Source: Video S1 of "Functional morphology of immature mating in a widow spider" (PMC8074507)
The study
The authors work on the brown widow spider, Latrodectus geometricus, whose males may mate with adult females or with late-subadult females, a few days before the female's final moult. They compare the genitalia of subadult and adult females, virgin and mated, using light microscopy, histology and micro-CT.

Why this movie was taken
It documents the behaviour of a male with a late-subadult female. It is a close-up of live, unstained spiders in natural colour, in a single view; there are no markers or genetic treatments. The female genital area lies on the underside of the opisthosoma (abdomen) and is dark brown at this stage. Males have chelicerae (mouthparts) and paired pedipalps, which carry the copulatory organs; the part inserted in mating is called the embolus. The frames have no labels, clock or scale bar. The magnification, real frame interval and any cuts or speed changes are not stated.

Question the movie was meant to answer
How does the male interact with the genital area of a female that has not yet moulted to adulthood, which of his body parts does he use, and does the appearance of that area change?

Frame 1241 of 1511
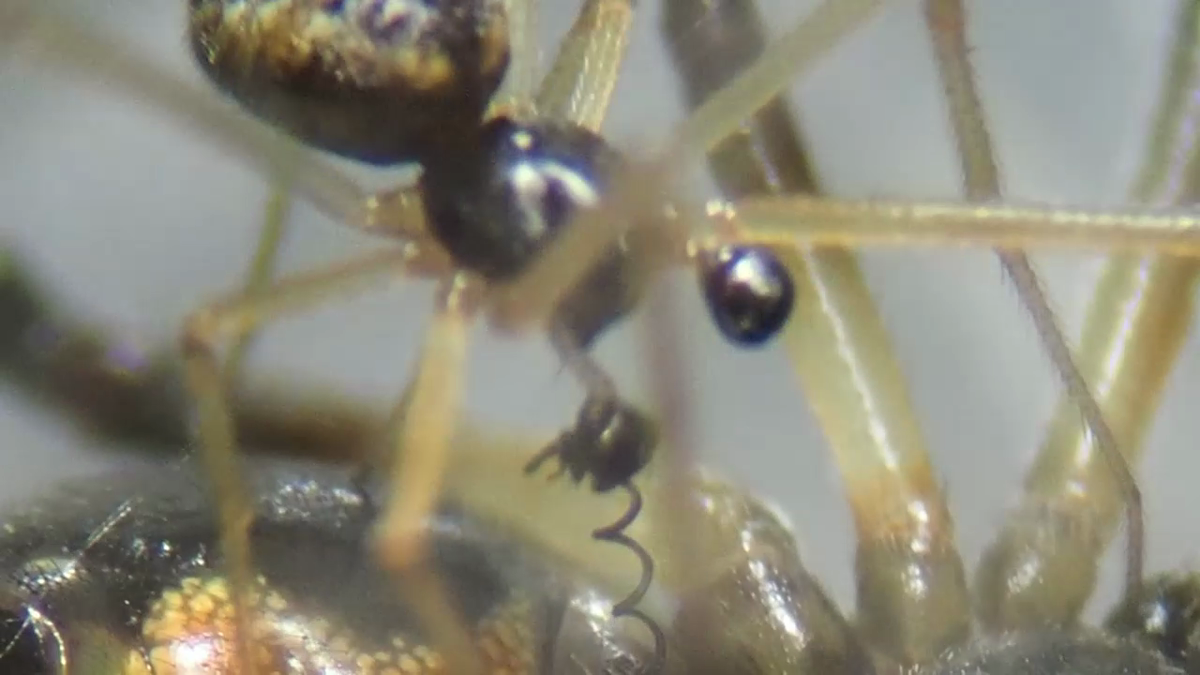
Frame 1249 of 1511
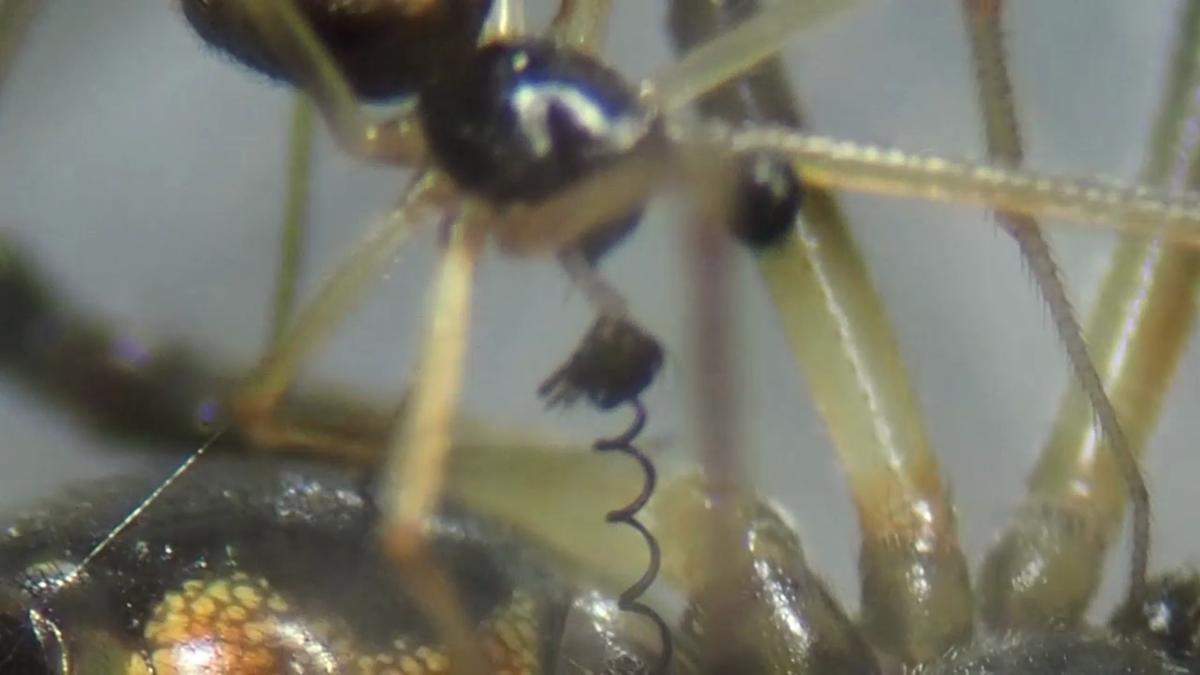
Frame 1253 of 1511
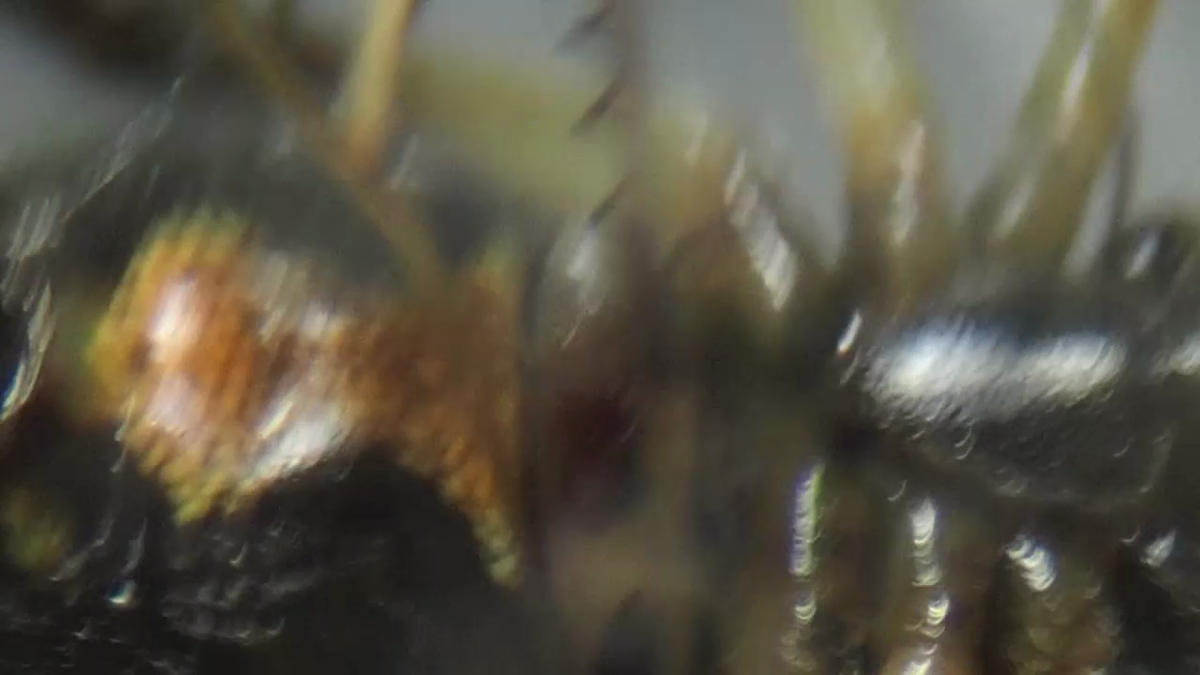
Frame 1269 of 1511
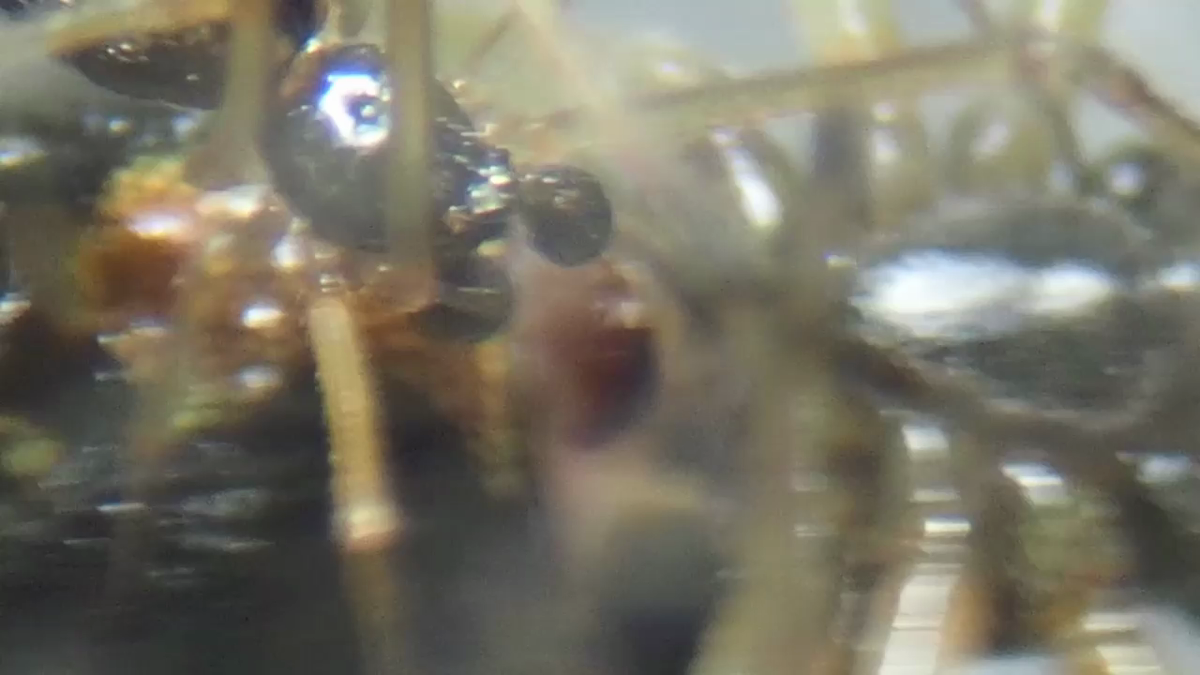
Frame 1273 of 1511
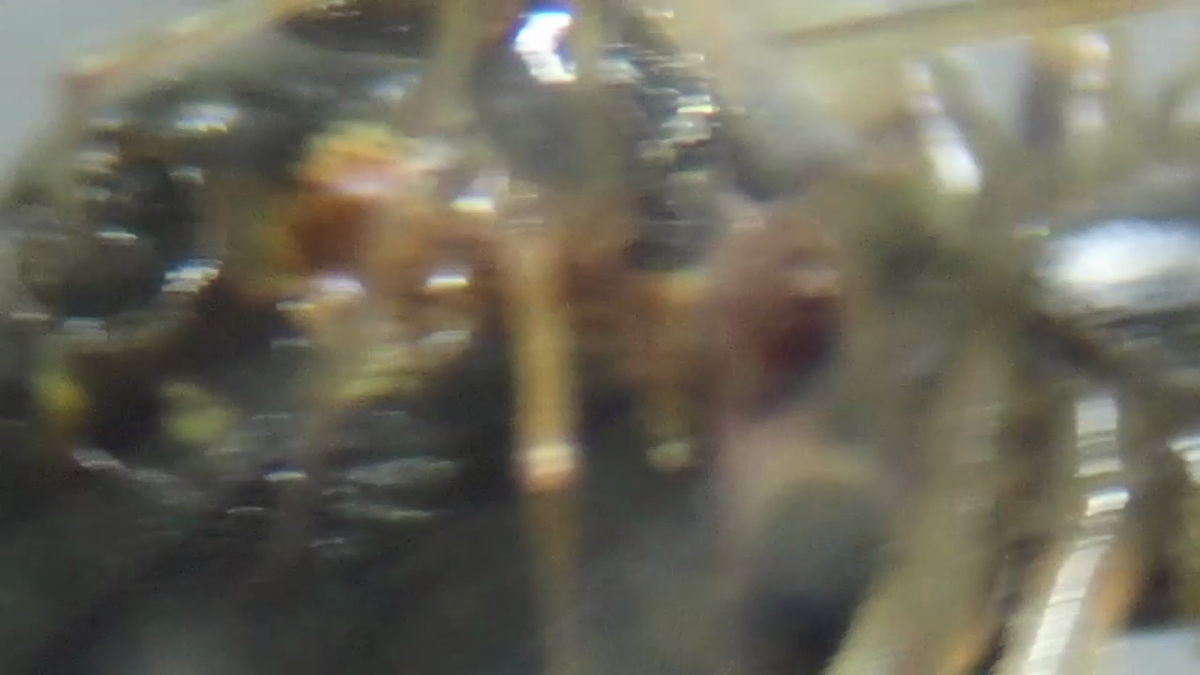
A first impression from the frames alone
The embolus leaves as a regular corkscrew whose turn spacing stays nearly constant. Seen: as the male lifts the palp, a long dark helix spans the gap. Roughly one more turn appears between 1241 and 1249, but the spacing between turns barely changes. A spring pulled from a fixed point should open its pitch, so this looks like a preformed, fairly stiff coil emerging. Inference: it may unscrew along a matching coiled duct, which would require the duct of a not-yet-moulted female to be already formed and passable. This is also the strongest evidence in the movie that the embolus was deep inside her.

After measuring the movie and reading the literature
Male widow spider's coiled organ stretches like spring
In one filmed withdrawal from a not-yet-adult female, a male brown widow's coiled mating organ is drawn out like a spring: its lower turns stay almost still beside her, and the extra turn appears on his side, not out of her.

What could not be tested: the embolus carries no marks to follow, the female end and the release are out of view, and there is only one event (1 pair, 4 usable frames).

A male brown widow lifts his palp from a late-subadult female, and a dark corkscrew spans the gap. It is the embolus, the part inserted in mating. Between frames 1240 and 1249 about one more turn comes into view, as the first reader said.

The question is which end that turn comes from. Marks on the female move no more than 5 px, while the male's bulb rises 72 px. A stiff coil pulled straight out of her would carry its turns up by the same amount. Instead the two lower turns rise only about 8 and 16 px relative to her, and the additional turn first appears directly under the bulb at 1243. In this event the coil seems to be paid out from his side.

One alternative survives that test: a corkscrew sliding along its own track also seems to stand still. But it would need about one rotation of the bulb. The bulb looks the same in all four frames (matches 0.89-0.97), while a mirrored bulb scores 0.60-0.78 and the other palp, seen from another aspect, 0.56-0.68. Rotation hidden inside the bulb is not excluded.

Whether the turns also open is less certain. The lower spacing grows from 77 to 85 px; corrected for the coil's slant it is 80 to 86 px, while the coil narrows from 51 to 48 px. Longer and narrower fits a pulled spring, but each change is only 1-2 standard deviations. At 1237 the turns look tighter, in overlapping loops. By 1255-1261 no helix remains at her genital area, and later a bulb carries a compact ringed structure. Grip, release and recoil are inferred.

So 'preformed coil' is supported, chiefly by source Fig. 9; 'emerging from her' is contradicted; 'unscrewing' is unlikely but open. The exposed turns do not measure how deep the embolus was.

The larger inference, that a not-yet-moulted female already has a formed, passable duct, is right but is the source paper's own conclusion. A later paper reports matching coil numbers and one shared mechanism in immature and adult matings. In the passages I read neither describes the drawn-out coil, none of the 12 figures shows it, and searches found no other account. What remains is a small mechanical detail.

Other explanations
1. First reader's reading, a stiff preformed coil emerging from the duct by translation: about 4%. It predicts cusps rising with the bulb (72 px) and new turns entering from below; they rise 8-16 px and the new turn appears at the top.
2. Rigid unscrewing along a matching duct: about 12%. FOR: a screw sliding along itself would also leave cusps nearly fixed, and the lack of a firm pitch change is compatible with it. AGAINST: it needs about one bulb turn; none is seen at intermediate frames, while the same test scores clearly lower on a different aspect (0.56-0.68 against 0.89-0.97). Rotation hidden inside the bulb is not excluded.
3. Extra turn hidden below the field or revealed by camera movement: about 2%. Female landmarks move 5 px or less; the turn appears at the top.
4. Tilt explains the spacing change: about 35% for that number alone. Simple tilt should leave width unchanged; width falls by about 6%, but within error. It does not affect where the turn appears.
5. Silk or another strand: under 2%. It is a uniform, dark, regular helix joined to the bulb.

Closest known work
NEAREST, opened: PMC11963396 (2025, L. geometricus). Same: long coiled embolus with coils corresponding in number to the female duct coils, hooked in and threaded through the duct; immature and adult matings share the mechanism; embolus tips reached the posterior spermathecal lobe in all pairs that could be traced. Differs: frozen, coupled pairs; the passages read describe no drawn-out coil at withdrawal. What is left as new is only that detail: turns appearing at the bulb end while lower turns stay nearly still, in one event.
Source, opened: PMC8074507: same event; coiled embolus and formed spiral duct; no withdrawal mechanics in the passages read.
PMC5725485, opened: immature mating in Latrodectus; no hit for embolus, coil or palp.
Seven searches found no paper describing a widow embolus stretched between male and female. Older and paywalled work on Latrodectus genitalia was not reachable, so absence in print is not established.

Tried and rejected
Strand thickness as a material marker: 9.5-10.6 px everywhere, uninformative. Finger-tip angle from a thresholded bulb: blob area varied from 2587 to 5388 px, so only a coarse check. Constant loop length as a test of stretch: 178, 181, 170, 173 px with SD about 7, so it neither supports nor rejects stretch. My first statement that the pitch opens was too firm: the change is 1-2 SD. Cusp positions alone cannot separate unscrewing from pay-out. Embolus pitch was not matched to duct pitch: the movie has no scale bar, and a pulled coil does not show its resting pitch.

